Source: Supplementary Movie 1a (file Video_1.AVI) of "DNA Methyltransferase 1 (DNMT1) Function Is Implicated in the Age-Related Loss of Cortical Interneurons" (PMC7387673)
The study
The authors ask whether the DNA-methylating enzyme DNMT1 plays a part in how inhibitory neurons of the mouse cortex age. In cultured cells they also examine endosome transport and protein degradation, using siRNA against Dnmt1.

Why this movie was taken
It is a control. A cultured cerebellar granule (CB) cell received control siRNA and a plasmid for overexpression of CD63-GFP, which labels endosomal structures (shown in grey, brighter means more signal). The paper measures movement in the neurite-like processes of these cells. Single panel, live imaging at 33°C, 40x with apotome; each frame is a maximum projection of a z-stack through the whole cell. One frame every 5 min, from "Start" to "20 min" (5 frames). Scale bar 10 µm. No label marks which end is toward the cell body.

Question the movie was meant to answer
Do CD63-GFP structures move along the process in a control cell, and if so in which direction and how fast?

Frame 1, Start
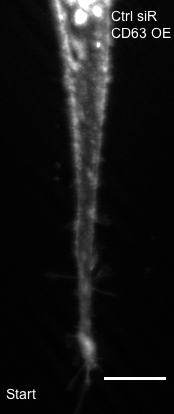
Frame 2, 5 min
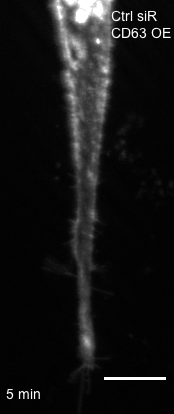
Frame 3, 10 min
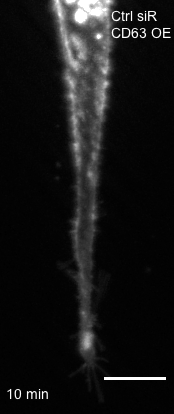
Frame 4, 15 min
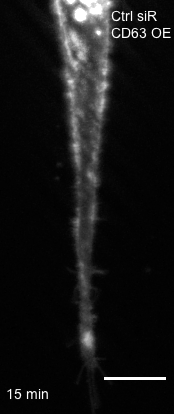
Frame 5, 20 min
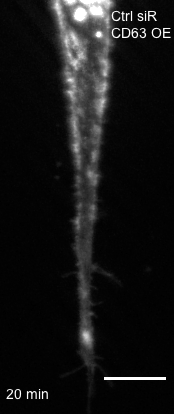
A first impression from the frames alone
Opposed axial creep of the two edges, with the interior moving against one edge: possible circulating cortical flow or axial twist. Seen: CD63 patches on the punctum's side creep about 0.9-1.2 µm toward the tip over 20 min. Patches on the opposite edge move roughly 0.6 µm toward the wide end between 5 and 20 min. The punctum and the loop's inner arm also move toward the wide end until 15 min. Estimate: about 1.5 µm of relative slip across a process about 7 µm wide would need roughly a 12 degree turn if the process simply bent in plane, and its outline shows no such turn. Inference: the two membrane-cortex faces may shear past each other through asymmetric actin flow, slow axial twisting or one-sided adhesion. The endosome's retrograde drift could then be partly return flow rather than motor transport. The background does not predict this.

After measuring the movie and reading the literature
Opposite edges of a cell process slide oppositely
In one cell, over 20 minutes, bright patches on one edge of a thick nerve-cell-like process shifted about 1 µm toward its tip while those on the other edge shifted about 1 µm the other way, without the process bending; whether membrane or only a surface pattern moved cannot be told.

This rests on one stretch of one process in one cell, and the experiments that would name a cause (actin and membrane labels, 3D stacks, finer time steps) cannot be run on this file. One test also came out against it: matching frame 1 directly to frame 5 fails on the right edge, so direction there depends on linking 5-minute steps.

The first reader thought the two rims of the process creep in opposite directions, with the interior joining one of them. The rim part holds. In a 7 µm stretch, the right rim moved toward the tip and the left rim toward the wide end in 4 of 4 steps, by about 1.0 and 1.2 µm. A two-dimensional match agreed. Background drift is 0.15 µm. The true frame order fits steady motion better than any of 60 orders on both edges, and filter choice or skipping a frame does not change the signs. The slip is confined to overlapping windows covering rows 58-133; further down, it is lost.

The interior part is mixed. The loop's inner arm moves 0.2 µm at most, and the centre beside the slip is still. Lower down, the centre may shift 0.4-0.9 µm toward the wide end, mostly in the last step, with the two methods disagreeing. The tip bulb also moves back 1.3 µm.

Bending does not explain it: the midline changes by less than a degree at the two cleaner thresholds, and a synthetic 8-degree bend fails to reproduce the slip while a synthetic shear does.

The punctum moves 2.0 µm toward the wide end by 15 minutes, then slightly back, at a speed inside the paper's control range (Fig. 5E). Ordinary endosome transport suffices (inference).

What moves at the rims is untested. I favour folds or protrusion bases travelling as a pattern, independently on each side (50%), since surface waves can travel without membrane flow (PMC12849310). Coherent shear (20%) and 3D rolling (20%) remain open; the shared large first step favours a common cause. Known neurite actin waves, microtubule flow and counter-rotating embryo cortex are ten or more times faster and differ in geometry.

The passages and figures read in the source report vesicle speeds only. The other three movies lack a comparable process. A short search found no report of opposed rim motion in a neurite, which does not prove absence. Methods mention imaging for 1 h with z-stacks; if kept, these are the cheapest test.

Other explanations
1. Coherent shear or circulation of membrane-cortex (first reader). For: opposite signs, similar size, shared large first step, graded falloff; a synthetic ±6 px shear is recovered as -5/0/+5; possible interior shift toward the wide end at rows 115-150. Against: one cell, one stretch; centre and loop arm beside the slip still; no closed return path seen. Needs cortex and membrane labels: not available. About 20%.
2. Rolling or tilting in 3D, with oblique folds entering and leaving the projected rim. For: maximum projection, 5-min gaps; rolling an obliquely banded tube would shift its two limbs oppositely. Against: interior boxes show sideways shifts of at most 1 px per step. Needs z-stacks: not available. About 20%.
3. In-plane bending or rotation. Midline bend changes by at most 0.9 degrees at thresholds 30 and 40; threshold 20 gives 2.3 degrees in frame 2, when floating debris touches the outline. An imposed 8-degree bend reads -8.1 and gives only -1/+3 px. The two edge slopes do each relax by about 1.5-2 degrees, but symmetrically, i.e. less taper, not a turn. About 2%.
4. Mismatch, turnover or aliasing of repeated patches. For: the frame 1 to 5 match on the right fails. Against: steps well below half the spacing, true frame order best of 60 on both edges, frame-skipping keeps signs. About 8%.
5. For the punctum only: return flow. It runs 7-9 µm/h until 15 min, within the control retrograde range (about 5-24 µm/h, median about 11, Fig. 5E), and the centre nearby hardly moves. Ordinary endosome transport suffices, about 90%; a motor was not tested.

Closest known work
Nearest opened: PMC12849310 (passages), detached Dictyostelium: surface waves and cortical actomyosin travel rearward while membrane marker and beads do not. Same: pattern travelling along a cell surface. Differs: organism, single direction, µm/min speeds rather than about 0.05 µm/min.
PMC4805541 (opened passages): neurite actin waves, nearly all toward the tip, 2-3 µm/min. Differs: 40-60 times faster, whole shaft, growth-cone-like.
PMC9635824 (opened passages): microtubule array flows toward the soma at about 0.5 µm/min. Differs: interior, one direction.
PMC4269833 (opened passages): anterior and posterior halves of the C. elegans zygote cortex counter-rotate at about 3 µm/min relative. Same: opposed surface flows in one cell. Differs: circumferential, front versus back, labelled cortex.
PMC5736583 (opened passages): growth-cone filopodia rotate and retract helically. Differs: filopodia, not shaft edges.
PMC8960877 (filopodial twisting) and PMC7394549 (chiral flow): search abstracts only, not opened.
Left as new: opposed lengthwise motion of the two rims of one neurite-like process, in one cell.

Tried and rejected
Stage drift: too small, cannot give opposite signs. Bending or in-plane rotation (outline angles; synthetic bends): rejected. Noise alone (synthetic): zero shift. Chance correlation and random frame order: unlikely. Dependence on filter scale or on one frame: none for the signs. Long-lag matching on the right edge: failed, counts against. Loop arm as part of an interior stream: not found. Replication in Videos 2-4: geometry unsuitable. Searches on neurite twist, membrane flow and cortical flow found no match.

